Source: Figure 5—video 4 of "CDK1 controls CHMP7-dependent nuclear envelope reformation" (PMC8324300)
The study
The authors use live imaging and biochemistry to examine how CHMP7, an ER-localised ESCRT-III family protein involved in rebuilding the nuclear envelope after mitosis, is controlled as human cells divide.

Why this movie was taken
CAL-51 cells were edited at both copies of the CHMP7 gene so that the endogenous protein carries mNeonGreen (mNG-CHMP7, green, the only channel). They were arrested in prometaphase with nocodazole, which removes microtubules, and then forced out of mitosis with the CDK1 inhibitor RO-3306. Spinning-disc confocal, single panel; DNA and membranes are not separately marked. The caption gives one frame every 30 s; the printed clock runs from 0.0 to 25.5 min. It is not stated whether 0.0 is exactly the moment of drug addition. The scale bar is labelled 5 µm in the frames, but the caption says 10 µm. Some file frames are repeats. A companion movie (video 5) has the same treatment.

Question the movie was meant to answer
When microtubules are absent, does the distribution of CHMP7 change during forced mitotic exit, and if so when and where?

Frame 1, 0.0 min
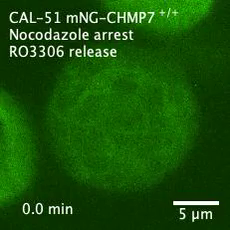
CHMP7 in this rounded, prometaphase-arrested cell is spread through the cytoplasm, with no bright foci or continuous rim marking a nuclear envelope. The signal is grainy, with faint curved bands around a slightly dimmer interior and a darker patch near one side. The bands are probably ER sheets, into which the nuclear envelope's membrane merges in mitosis. The dimming is too shallow to show that chromosomes are excluding the protein in this plane, and neither DNA nor membrane is marked. The cell is about 18 µm across by the printed 5 µm bar, reasonable for a mitotic cell; a 10 µm bar would double that. Adjacent cells are brighter, but their cell-cycle stage cannot be judged from what is in view.

From other work, CHMP7 binds ER membrane and, as cells leave mitosis, meets the inner nuclear membrane protein LEM2 on membrane wrapping the chromatin. There it assembles and recruits other ESCRT-III subunits, which close remaining holes, including those where spindle microtubules pass, so that the nucleus is sealed. Assembly must be restrained until then, and CDK1 phosphorylation is a plausible brake.

Nocodazole holds the cell in mitosis through the spindle checkpoint, with CDK1 active. RO-3306 inhibits CDK1 directly and forces exit without a spindle. If CDK1 loss is enough to release CHMP7, it should gather without microtubules to guide it. This frame shows no such assembly, and so serves as the dispersed baseline.

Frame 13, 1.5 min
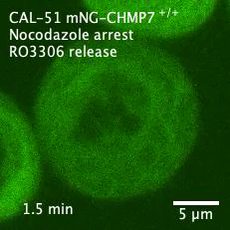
CHMP7 is still held off the chromosomes: it stays dispersed through the cytoplasm and faint ER-like bands, with no foci or rim, even where it borders the large, irregular dark region now seen in the cell centre. That lobed region is probably the clumped mitotic chromosomes, which exclude ER membrane and most cytoplasmic protein; without microtubules they cannot line up on a plate.

The dark region grew from a small central patch over about a minute, but the outlines of this cell and its neighbours widened too, so the focal plane probably moved deeper into the cells. This need not mean chromatin moved or CHMP7 left the centre, and the modest brightening is not evidence of more protein.

If RO-3306 is already acting, CDK1 substrates may still be awaiting dephosphorylation, or chromatin may not yet be wrapped by membrane carrying LEM2; this frame cannot separate these.

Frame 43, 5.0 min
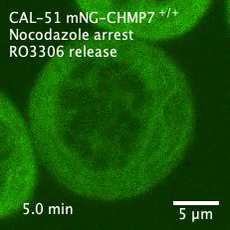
CHMP7 has still not assembled on chromatin by 5.0 min: no foci or rim appear where the cytoplasm meets the central region, so whatever restrains it seems to be holding, or its membrane partner is not yet in place.

The CHMP7-poor centre has become a large, rounded area, growing mostly by 3.5 min and little afterwards. The cell's outline barely widened, but the upper neighbour also came to show a darker interior, so continued focal drift toward mid-cell probably explains much of this; chromosome spreading cannot be excluded.

The centre is mottled: its darkest patches, many along its edge, are probably chromosomes, with weaker CHMP7 signal between them. A tongue of signal that indented the region around 2.5–3.5 min fits cytoplasm or ER reaching between chromosomes. Curved bands in the outer cytoplasm are probably ER sheets, kept outside the chromosome mass. The weaker signal inside may be CHMP7 not bound to ER, or blur from neighbouring planes, and is not evidence of recruitment.

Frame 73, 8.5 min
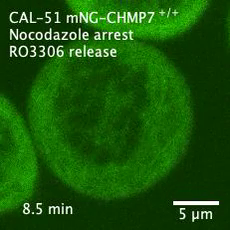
CHMP7 remains unassembled at 8.5 min. It is still dispersed in the cytoplasm, with no lasting foci or rim at the border of the chromosome region, so its restraint, or the lack of a membrane partner on chromatin, has outlasted another 3.5 minutes.

The cell outline and the CHMP7-poor centre now hold nearly the same size, suggesting that the focal drift has largely settled and that this is close to the chromosome mass's real extent in this plane. The mass has neither split nor clearly compacted, and the cell stays round with no furrow, so mitotic exit is not yet evident.

Inside, weaker CHMP7 signal forms changing patches and strands, now including an oblique streak between dark, probably chromosomal, patches. A brighter central patch around 6.5 min did not persist. This is probably cytoplasm or ER between jostling chromosomes rather than recruitment. The outer ER-like bands also fade and return, probably as sheets move through the focal plane.

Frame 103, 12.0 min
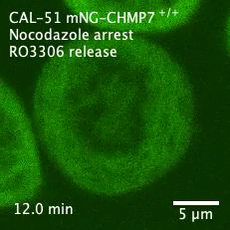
The chromosome mass is probably beginning to draw together, while CHMP7 still has not assembled on it. From about 9.5 min the CHMP7-poor centre shrinks gradually, losing about a fifth of its area by 12.0 min, while the cell's outline loses only about 5%, so focal drift alone explains this poorly, though it is not excluded. In other human cells, Ki-67 keeps mitotic chromosomes apart, then collapses at exit and promotes their clustering, and CDK1 inhibition can trigger that change (PMC8786303). It could be happening here, but DNA is not marked.

The darkest patches now form a broken ring around a weaker, more continuous central CHMP7 signal, probably chromosomes surrounding trapped cytoplasm or ER. This signal stays diffuse and dimmer than the outer cytoplasm, so it is not evidence of recruitment.

The cell's lower edge has flattened slightly and the left neighbour has become more angular, perhaps early cortical change as CDK1 activity falls, or simply cell movement. With no CHMP7 foci or rim, any onset of exit precedes visible assembly.

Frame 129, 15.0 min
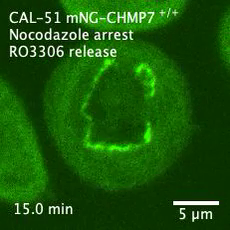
CHMP7 has abruptly gathered around the chromosome mass, so its recruitment does not need a spindle. It was still dispersed at 14.0 min. At 14.5 min a faint brightening appeared on the mass's right edge, and by 15.0 min bright segments outlined much of the border. Such a rapid switch fits cooperative assembly once CDK1's brake is lifted and membrane carrying LEM2 reaches chromatin, though neither phosphorylation nor LEM2 is visible here.

The CHMP7-poor region had kept shrinking beforehand, by about 30% in area from 12.0 to 14.5 min, which fits chromosome clustering. The cell's outline lost about 15% over the same time, so whole-cell contraction or focus explains part of it. The rim is uneven, with gaps of roughly 2–3 µm at the top and right and a hook at the upper right, perhaps membrane folding around a chromosome lobe. The gaps may lack membrane or only CHMP7, so this does not show a sealed nucleus.

The surrounding cytoplasm dims by about 15% as the rim appears, while the neighbouring cell keeps its brightness and this cell's total signal does not fall. CHMP7 is therefore being drawn from that pool rather than bleached, although focus may contribute. The cell remains round and undivided.

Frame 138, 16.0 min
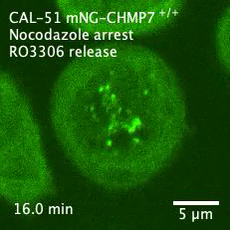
CHMP7 is reorganising from stretches of rim into discrete clusters, within a minute of its recruitment. By 15.5 min the smooth segments had broken into beads and short, kinked pieces, with slivers of CHMP7-poor material, probably chromatin, already outside them at the lower corners of the mass. By 16.0 min about a dozen foci, including a large cluster toward the lower right, lie mostly within the CHMP7-poor region rather than along its edge.

The beading fits CHMP7 condensing into local assemblies, probably with LEM2, at membrane holes or folds. In other cells ESCRT-III forms transient foci at sites of nuclear envelope sealing and VPS4 takes them apart, so partial disassembly may also contribute. Since microtubules are absent, spindle fibres are not needed to make CHMP7 punctate.

The move inward is probably real: the foci's spread about their centre falls by about a third from 15.0 to 16.0 min, while the cell's diameter falls by a tenth. In another nocodazole-arrested cell released the same way, foci also come to lie inside the CHMP7-poor region while the outline barely changes. Chromatin bulging outward around CHMP7-bearing membrane could produce this. The interior also brightens briefly, so some foci may lie on the mass's surface near the focal plane. Sealing cannot be judged, and the cell remains undivided.

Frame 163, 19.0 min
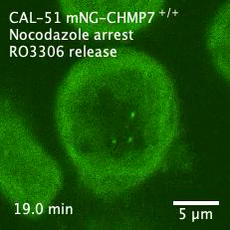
CHMP7's assemblies are now coming apart, so its gathering on chromatin is a brief pulse. About a dozen compact foci at 16.5 min fall to eight by 17.5, four by 18.0 and three faint ones at 19.0 min. The weaker foci go first, while the brightest hold until about 18.0 min and then fade with little rearrangement. This fits disassembly in place, probably by VPS4 once local membrane remodelling is finished, though sealing itself is not visible.

The surrounding cytoplasm brightens as foci disappear, while the neighbouring cell stays steady, consistent with CHMP7 returning to the ER pool rather than bleaching. The outer band ends brighter than before recruitment, so cell narrowing, ER crowding or focus must add to the return. It borders a larger CHMP7-poor interior with two zones: an irregular darkest core, probably a re-forming nucleus, and a dim surround, probably cytoplasm and ER. A small dark pocket has become distinguishable beside the core since about 17.5 min, perhaps a micronucleus or a vacuole. In budding yeast, CHMP7's counterpart is actively exported from nuclei, and its predicted export signals are conserved in humans (PMC6461442).

The last foci lie within or at the edge of the core, which fits membrane folds or trapped membrane. The cell's lower edge bulges outward without a furrow, probably from cortical contractility as it exits mitosis undivided.

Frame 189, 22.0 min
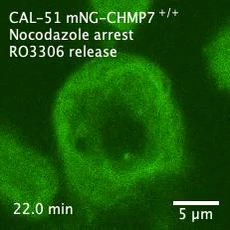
CHMP7's pulse on chromatin has almost ended, and most of the protein is back in the cytoplasm. Of the three remaining foci, the upper one lasted to 20.0 min in the same place and was nearly gone by 20.5 min. Only weak, intermittent specks then appear at the lower border of the CHMP7-poor core, barely above the cytoplasm's texture at 20.5 and 21.5 min and absent at 21.0. One becomes clear at 22.0 min, about a third as bright as the earlier foci. It lies below the positions of the earlier foci, so it is probably a new, small assembly, though an older one that moved is possible. No rim returns, so the recruited pool has not been replenished.

The darkest interior, probably the nucleus, draws into a more compact core with intermediate signal around it. The small dark pocket beside it persists as a separate CHMP7-poor compartment and stands out more clearly; it could be a micronucleus or a vacuole.

The cell becomes angular, with a brief protrusion at its lower right and a broadening base but no furrow, probably cortical contraction and early respreading as it exits undivided. The neighbours' outlines shift too, so focus may contribute to these shape changes.

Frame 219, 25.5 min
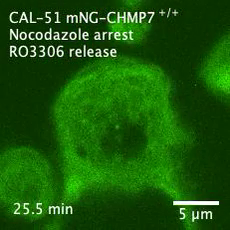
CHMP7 has settled back into an interphase-like distribution, dispersed through the cytoplasm and kept out of a compact, probably nuclear core. The core's border sharpens by about 23.0 min, and CHMP7 fills in much of the dimmer zone around it, so that zone is probably cytoplasm and ER. The focus at the core's lower border fades to the texture of the cytoplasm at 23.0 min, is clear again at 23.5–24.0 and gone at 24.5. Single specks then show at the lower right border at 25.0 and at the upper border at 25.5 min. Small, brief gatherings therefore probably continue around the core, perhaps at late envelope defects, but no rim returns. A faint strand crosses the core, perhaps an envelope fold, and the dark pocket beside it remains.

The cell is probably respreading: its lower edge becomes concave between two extending arms, as actin contractility produces between adhesion sites. A rightward bulge largely retracts and no furrow forms. A focal shift may contribute to the core's smaller outline.

Overall, forced exit without microtubules gave one major CHMP7 pulse: rim from about 14.5 min, foci by 15.5, mostly dispersed by 20.5. Spindle fibres are therefore dispensable for recruitment and release; the trigger fits CDK1 loss, but the movie does not test sealing.

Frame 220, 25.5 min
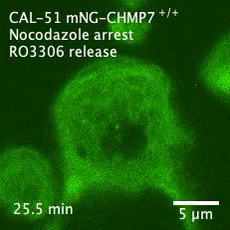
CHMP7 shows no new behaviour here. This is the same 25.5 min image repeated, with an unchanged clock and matching cell outline, CHMP7-poor core and speck at the core's upper border. No biological time has passed, so the repeat cannot show that the dispersed state is stable or that the speck is a lasting assembly.

The movie therefore ends with CHMP7 mostly back in the cytoplasm, probably on ER, and kept out of a probably re-forming nucleus in an undivided cell. The single pulse fits a brake lifted by CDK1 loss, followed by disassembly, perhaps by VPS4. However, it comes from one cell in one focal plane, without markers for DNA, LEM2 or VPS4. Because drug addition may not coincide with 0.0 min, the 14.5 min onset is not a measured delay after CDK1 inhibition.

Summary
CHMP7 is held dispersed in the mitotic cytoplasm, probably on ER, and in other work assembles with LEM2 on membrane around chromatin at mitotic exit. Here it stayed dispersed from 0.0 to 14.0 min, excluded from a central region that is probably clumped chromosomes; early growth of that region was probably mostly focal drift. From about 9.5 min the region shrank faster than the cell outline, consistent with chromosome clustering. CHMP7 began to gather at 14.5 min and formed an interrupted rim by 15.0 min, while the cytoplasm dimmed about 15% and a neighbouring cell did not. The rim broke into beads by 15.5 min and inward-lying foci by 16.0–16.5 min. About a dozen foci fell to three by 19.0 min, and CHMP7 was mostly back in the cytoplasm by 20.5 min, which fits disassembly, perhaps by VPS4. Brief small specks still appeared at the border of a compact, probably nuclear core up to 25.5 min. The cell was probably respreading, with no furrow seen. The movie fits a brake lifted by CDK1 inhibition, then self-limiting assembly.

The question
Yes: CHMP7's distribution changes during forced exit under nocodazole. It moves from the cytoplasm to the border of the presumed chromosome mass at 14.5–15.0 min, becomes foci mostly inside that region by 16.0 min, and largely disperses by 20.5 min. The companion nocodazole cell also goes from dispersed to rim to inward foci, but some foci last more than 12 minutes, so duration varies. Cells arrested with STLC, which does not remove microtubules, gather CHMP7 at about 15–17 min on their own clock, with a similar sequence. Losing microtubules therefore causes no obvious delay, if the clocks start alike. It answers "where" only partly, because chromatin and membrane are unmarked and one plane is shown. It cannot give the delay after RO-3306, prove that CHMP7 dephosphorylation is the trigger, or show sealing, and no cell left in nocodazole without RO-3306 is shown here.

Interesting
1. The CHMP7-poor region shrinks for about five minutes before CHMP7 switches on within a minute. Chromosome clustering may prepare a surface for membrane and LEM2, making recruitment wait for more than CDK1 loss. Confidence is moderate for the order, low for causation. Test: image DNA, LEM2 and CHMP7 in 3D, with and without Ki-67.

2. The rim is patchy and draws into foci inside the region without spindle fibres. The foci's spread falls by about a third in a minute, against a tenth for the cell's diameter, and a similar inward move occurs in companion cells with steady outlines. The foci could mark holes, membrane folds or trapped ER; the move is probably real, but its cause is uncertain. Test: correlative electron tomography at 15–16 min, plus VPS4 inhibition to see whether foci persist.

3. A small CHMP7-poor pocket is distinguishable beside the core from about 17.5 min and persists to 25.5 min. It lies near the lower left corner of the earlier rim, where a CHMP7-poor sliver was left outside the beads at 15.5 min. It could be a micronucleus from an unclustered chromosome, or a vacuole. Confidence is low. Test: label DNA, lamin and a nuclear import reporter, and follow later.

